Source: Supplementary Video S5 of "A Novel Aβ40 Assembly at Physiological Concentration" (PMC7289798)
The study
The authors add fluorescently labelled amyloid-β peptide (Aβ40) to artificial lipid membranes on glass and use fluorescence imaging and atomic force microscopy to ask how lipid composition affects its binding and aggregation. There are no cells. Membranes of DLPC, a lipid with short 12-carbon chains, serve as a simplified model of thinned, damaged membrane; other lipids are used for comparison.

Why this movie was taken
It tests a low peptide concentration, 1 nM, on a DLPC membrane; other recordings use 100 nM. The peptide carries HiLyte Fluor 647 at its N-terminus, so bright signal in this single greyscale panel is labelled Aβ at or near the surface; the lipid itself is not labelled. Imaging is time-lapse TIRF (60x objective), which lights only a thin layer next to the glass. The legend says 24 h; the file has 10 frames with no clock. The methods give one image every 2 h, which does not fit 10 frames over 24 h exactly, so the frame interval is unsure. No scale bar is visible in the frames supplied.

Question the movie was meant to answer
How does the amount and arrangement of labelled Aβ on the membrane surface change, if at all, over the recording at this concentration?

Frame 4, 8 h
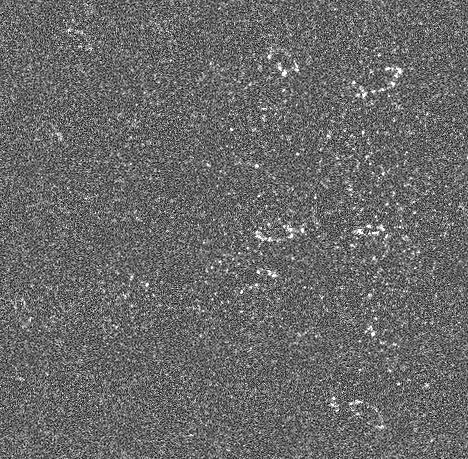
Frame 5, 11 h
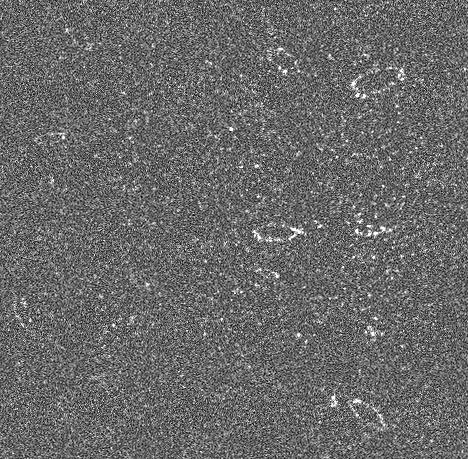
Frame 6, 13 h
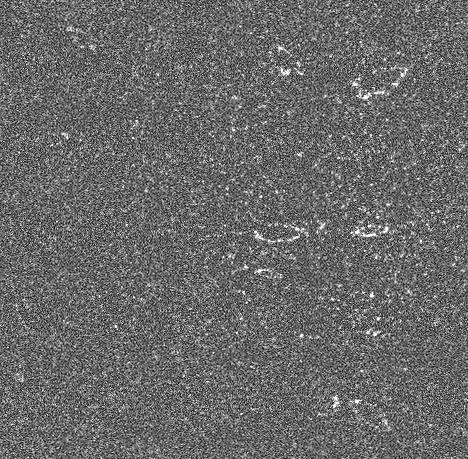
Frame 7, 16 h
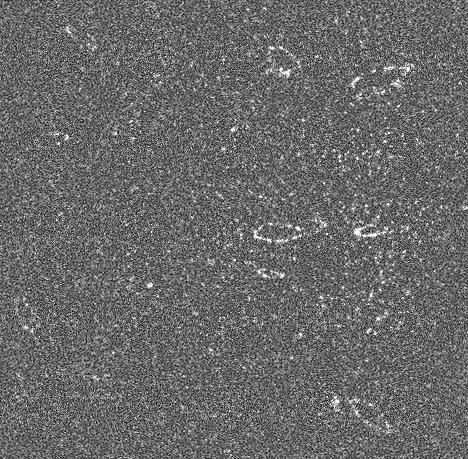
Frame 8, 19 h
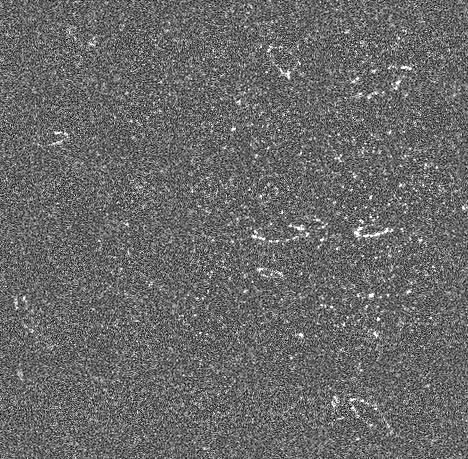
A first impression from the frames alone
Rims lose and regain Aβ section by section while the outline survives. The frames show the oval's upper side weak at 8 and 19 h and present at 11, 16 and 24 h. The upper-right loop is broken at 19 h and retraced at 21 and 24 h, on a similar or slightly larger outline. Losses and gains differ between sites in the same frame (at 13 h the lower-right loop fragments while the oval's lower rim stays labelled), which argues against focus alone. Bleaching cannot explain regains. Inference: the rim is a lasting scaffold with exchangeable peptide, unlike a stable fibril. Signal close to noise may exaggerate the gaps.

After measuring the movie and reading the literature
Aβ rims vary along their length; refilling unproven
At 1 nM, all four amyloid-β loops measured vary in brightness along their rims by more than modelled camera noise, but only one clearly shows a stretch dimming and recovering beyond noise, and the movie cannot tell whether peptide exchange, dye behaviour or rim movement causes it.

The tests that would settle this claim, bleaching one rim section, washing out peptide at 1 nM or imaging every few minutes, cannot be run on these files, and the pooled count of refilled sections is not significantly above noise. What can be measured is narrower than the reader's title.

The loops are beaded lines of labelled Aβ40, which the authors place at the edges of DLPC membrane patches. The outlines persist but are not fixed: the central oval's perimeter grows from about 19 to 29 µm between frames 3 and 10, mostly by frame 6. Duplicated frames were not found, and image sharpness is steady from frame 3.

I followed four rims and compared their sections with simulations in which labelling is constant and only noise and small path wobble vary. At bead scale, brightness varies more than simulated in 4 of 4 loops, even with the signal noise doubled. Growth and fit error could supply part of that. At section scale, a dip followed by recovery exceeds simulation at both noise levels in 1 of 4 loops, the upper-right (46 against 38-39), which is also where the fitted outline is least secure. The mid-right is borderline; the central and lower-right loops are inside simulation, though for the lower-right the test found only 9 of 20 inserted gaps. Pooled refills are 9 against about 5 expected (p 0.07-0.12). The oval's upper arc is weakest at 19 h, as described, but not at 8 h, and is never empty.

The 100 nM movie, the only other one measured, does not repeat the pattern: 0 of 325 rim pixels empty and refill while its big loop stands still, and its visible losses are breaks, curling and retraction. Its rims are near saturation and many molecules deep, so sparse turnover at 1 nM is not excluded.

My reading is few-molecule beads on a persistent, growing edge, varying through some mixture of peptide turnover, dye blinking and rim movement. The movie shows the variation; the cause is untested. The lasting-edge, exchangeable-peptide idea is the paper's own, from bleach recovery and washout at 100 nM. Its only figure labelled 1 nM (S3a) is a single still image. Loss and reappearance of single Aβ42 aggregates at 10 nM has been seen by AFM on another bilayer. What is left as new is a weak per-section time course at 1 nM, resting mainly on one loop.

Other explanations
1) Section-scale peptide exchange on a lasting edge (reader's view). For: bleach recovery and washout in the paper at 100 nM; upper-right excess in 1 of 4 loops at both noise levels. Against: 2 of 4 loops inside simulation, pooled p 0.07-0.33; no refills in S2. That it causes these particular gaps: about 0.3.
2) Rim motion, reshaping or fit error. For: perimeters grow; S2 ribbons break, curl and retract; the ellipse misses part of the upper-right rim in several frames, the very loop with the excess. Against: simulations already allow a 0.8 px wobble; central and lower-right outlines change slowly after frame 6. About 0.4 as a main contributor at upper-right.
3) Dye blinking, or bleaching with replacement. For: mostly 1-4-mer beads in the paper. Against: nothing separates it from exchange here. Not testable.
4) Focus or illumination. Against: constant autocorrelation in frames 3-10 and loops that change independently. Below 0.1.
5) Camera noise alone. For: section dips inside simulation in 2 of 4 loops, pooled counts not significant. Against: bead-scale excess in 4 of 4 loops. About 0.15; the noise slope of about 36 is approximate (r 0.36-0.58), hence the doubled-noise rerun. Rivals overlap and do not sum to 1.

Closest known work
Nearest, opened: PMC7289798 (source). Same: labelled Aβ40 exchanging with solution on lasting DLPC patch edges, by bleach recovery, single-molecule docking and washout. Differs: 100 nM, no per-section time course. Also opened (passages): PMC7036922, time-lapse AFM of 10 nM Aβ42 on a POPS bilayer (Fig. 5 legend), aggregates leave as others appear; differs: Aβ42, flat bilayer, no rims, label-free. Not opened, abstract in search only: PMC12735085 (Pep-1 targets and erodes POPC patch boundaries; no exchange) and PMC5372363 (on-surface aggregation where none occurs in solution). Left as new: only a weak per-section time course at 1 nM, with a clear excess in 1 of 4 loops. Found in no paper I searched, but the search was limited.

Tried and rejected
Fixed ellipses: rims grow, so replaced by per-frame fits plus a snapped path. Mid-right fits collapsed in frames 3-5 and were excluded. First simulations used the emptier left side and came out dimmer than data (e.g. 57 against 62); rerun with right-side background, matched brightness and doubled noise. S3 small-ring tracking wandered from x=38 to 52 and is discarded. Focus and duplicate frames tested, not found for the claimed interval. S2 as a repeat: breakage and retraction, no refills on the stationary outline.

